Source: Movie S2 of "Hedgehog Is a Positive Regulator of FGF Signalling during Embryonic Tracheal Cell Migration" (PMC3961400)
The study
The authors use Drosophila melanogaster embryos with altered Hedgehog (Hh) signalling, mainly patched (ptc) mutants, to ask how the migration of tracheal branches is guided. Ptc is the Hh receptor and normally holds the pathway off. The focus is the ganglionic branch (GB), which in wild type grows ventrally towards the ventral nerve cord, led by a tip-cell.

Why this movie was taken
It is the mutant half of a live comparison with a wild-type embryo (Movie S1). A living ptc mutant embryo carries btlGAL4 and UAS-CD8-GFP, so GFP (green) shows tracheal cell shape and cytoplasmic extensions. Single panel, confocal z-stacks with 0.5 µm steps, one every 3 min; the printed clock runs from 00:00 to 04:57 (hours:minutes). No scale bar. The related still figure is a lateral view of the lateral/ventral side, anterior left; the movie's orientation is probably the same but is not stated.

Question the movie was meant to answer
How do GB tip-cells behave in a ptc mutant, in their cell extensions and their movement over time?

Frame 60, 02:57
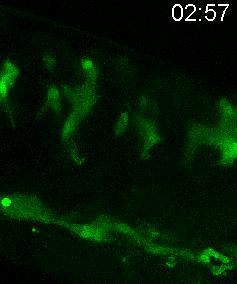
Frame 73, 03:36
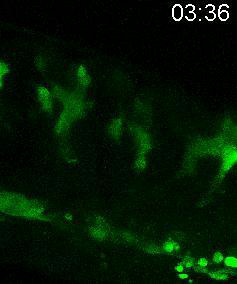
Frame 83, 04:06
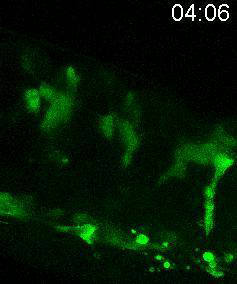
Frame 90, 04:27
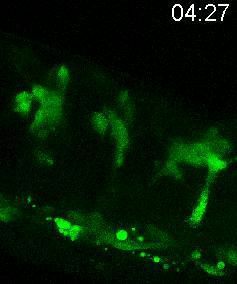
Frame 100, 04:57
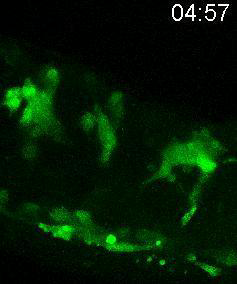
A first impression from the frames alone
A distal foot outlasts the arm that built it. Seen: the leader's arm thins to a faint thread by 03:15-03:18, but a short sideways foot stays near the former tip. It is still a distinct spot at 04:06-04:21, after the cell body has compacted dorsally, and it is gone by about 04:42. Late on, it slips anteriorly relative to the cell body. Inference: the tip may stay adhered to ventral tissue while the cell fails to pull itself forward or to release, so protrusion and adhesion would be uncoupled from translocation. The foot could also be a left-behind membrane fragment. This is more specific than poor guidance, because the tip holds a position it cannot use.

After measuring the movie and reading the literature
A stalled airway tip holds its place
In one of three airway branches followed in a single Patched-mutant fly embryo, a bright speck at the stalled front end stayed at one height in the image for over two hours while its link to the cell body dimmed; three of three normal branches show similar dim gaps, so the link may still be there.

Whether a stalled airway tip is really anchored cannot be decided here: there is no z-stack, adhesion or tension marker, cut, or second mutant movie.

What is seen is narrower. In 1 of 3 ganglionic branches (GBs) measured in one ptc embryo, a compact bright foot at the tip exceeds a matched empty window in 48 of 48 frames (f46-93) and stays in one image row to within 1.8 px (SD) for 2 h 20 min. During this time its link to the cell body weakens, to 15 grey levels or less above background in 21 of 48 frames. The other two mutant branches, scored for ventral extent, gave no comparable case.

The first description needs correcting. The foot predates frame 66. The arm becomes broad and dim (12-17 px), unlike a real filopodium (4-5 px). A dim fan accompanies the foot, and a round patch remains after the bright spot goes at frame 94. The anterior slip is mostly shared drift, and the body itself does not move dorsally; only its thresholded edge does.

The wild-type movie argues against reading the dim link as a break. In 3 of 3 wild-type branches, links fall to 15 or less in 6 of 16, 6 of 21 and 19 of 21 frames, with late minima of 2-8 (seen). These branches form continuous tubes. The mutant link had also dimmed and refilled earlier, and the paper's Fig 3B shows a distal GB nucleus on a fine lumen in a fixed ptc embryo. I infer a living, still connected front end whose connecting segment is deep, spread or dim (about 50%).

Several measurements count against this. The foot brightens as the link dims; most dimming comes before the body brightens; and the distal zone largely keeps its signal while the arm zone more than halves. If the movie is a maximum projection, as the paper's images are, focus loss alone is unlikely. True withdrawal from an adhered tip therefore remains possible (25%), as do another cell (15%) and a severed fragment (10%).

The paper already states that the tip-cell extends but cannot advance, and Fig 3F'' shows this foot unmarked. What remains new is the duration of one foot. Long-lived tracheal protrusions (PMC13260368) and anchoring renal tip cells (PMC3898071) are known, with mechanical tests missing here. The original stack would show whether the arm persists; cutting the dim segment would test tension.

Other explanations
1. Adhered tip with true arm withdrawal, protrusion uncoupled from body movement: about 25%. Untested mechanism. For: steady row in 48 of 48 frames; arm-zone signal more than halves while the distal zone is 4,650-8,000 at f64-85, mostly 6,400-7,700; foot brightens. Against: no adhesion or tension evidence; body template does not retreat dorsally (+3 to +5 px ventral); broad fan; similar wild-type gaps; 1 of 3 mutant branches.
2. Another GFP-positive cell at a different depth supplies the fan or the round patch: about 15%. For: abrupt change at f93-94; many GFP-positive bodies near the midline. Against: the foot and fan arise from the arm and are followed continuously to f93.
3. Severed fragment or detached distal cell: about 10%. For: link minimum 8-10 in some frames. Against: spot and fan brighten rather than decay, and a cell-sized patch remains.
4. Noise or compression: excluded for f46-93 (48 of 48 frames above the side window).

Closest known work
PMC3961400 (source, opened): nearest. Same embryo and movie; stalled GB tip with extensions stated, foot visible in Fig 3F'' but not described. Left as new: the 48-frame persistence of one foot while its link dims.
PMC13260368 (opened, passages): dorsal trunk cells make very stable protrusions towards ECM that recoil when cut; differs in cell type, no stall, and has mechanical tests.
PMC3898071 (opened, passages): renal tubule tip cells anchor to muscle for about 30 min, then permanently; different organ, anchoring tested.
PMC5117212 (opened, passages): tracheal tip cells become terminal cells with long extensions; dorsal branch, no lasting foot in the passages read.
PMC11473597 (not opened, search opening only): migrasomes on retraction fibres; only a lead.

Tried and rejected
First noise null: its fixed windows later held neighbouring cells; replaced by moving side windows. Whole-field phase correlation was erratic; regions were template-tracked. The midline deforms and is a poor reference. The 'isolated cell' positions jump between cells from f82 and were not used. Foot positions from f94 on are not used, because the tracker moves onto the round patch. Wild-type point positions (SD 8-14 px in y) jump between features, so they are not a fair test of whether wild-type tips hold position. Zone sums in a check can include neighbouring cells. The first draft named a paper pattern ('PMC6822-type') that came from no search; it is withdrawn. The first draft's ranges for the fan (15-23) and distal zone (7,000-8,000) were too narrow and are corrected here.

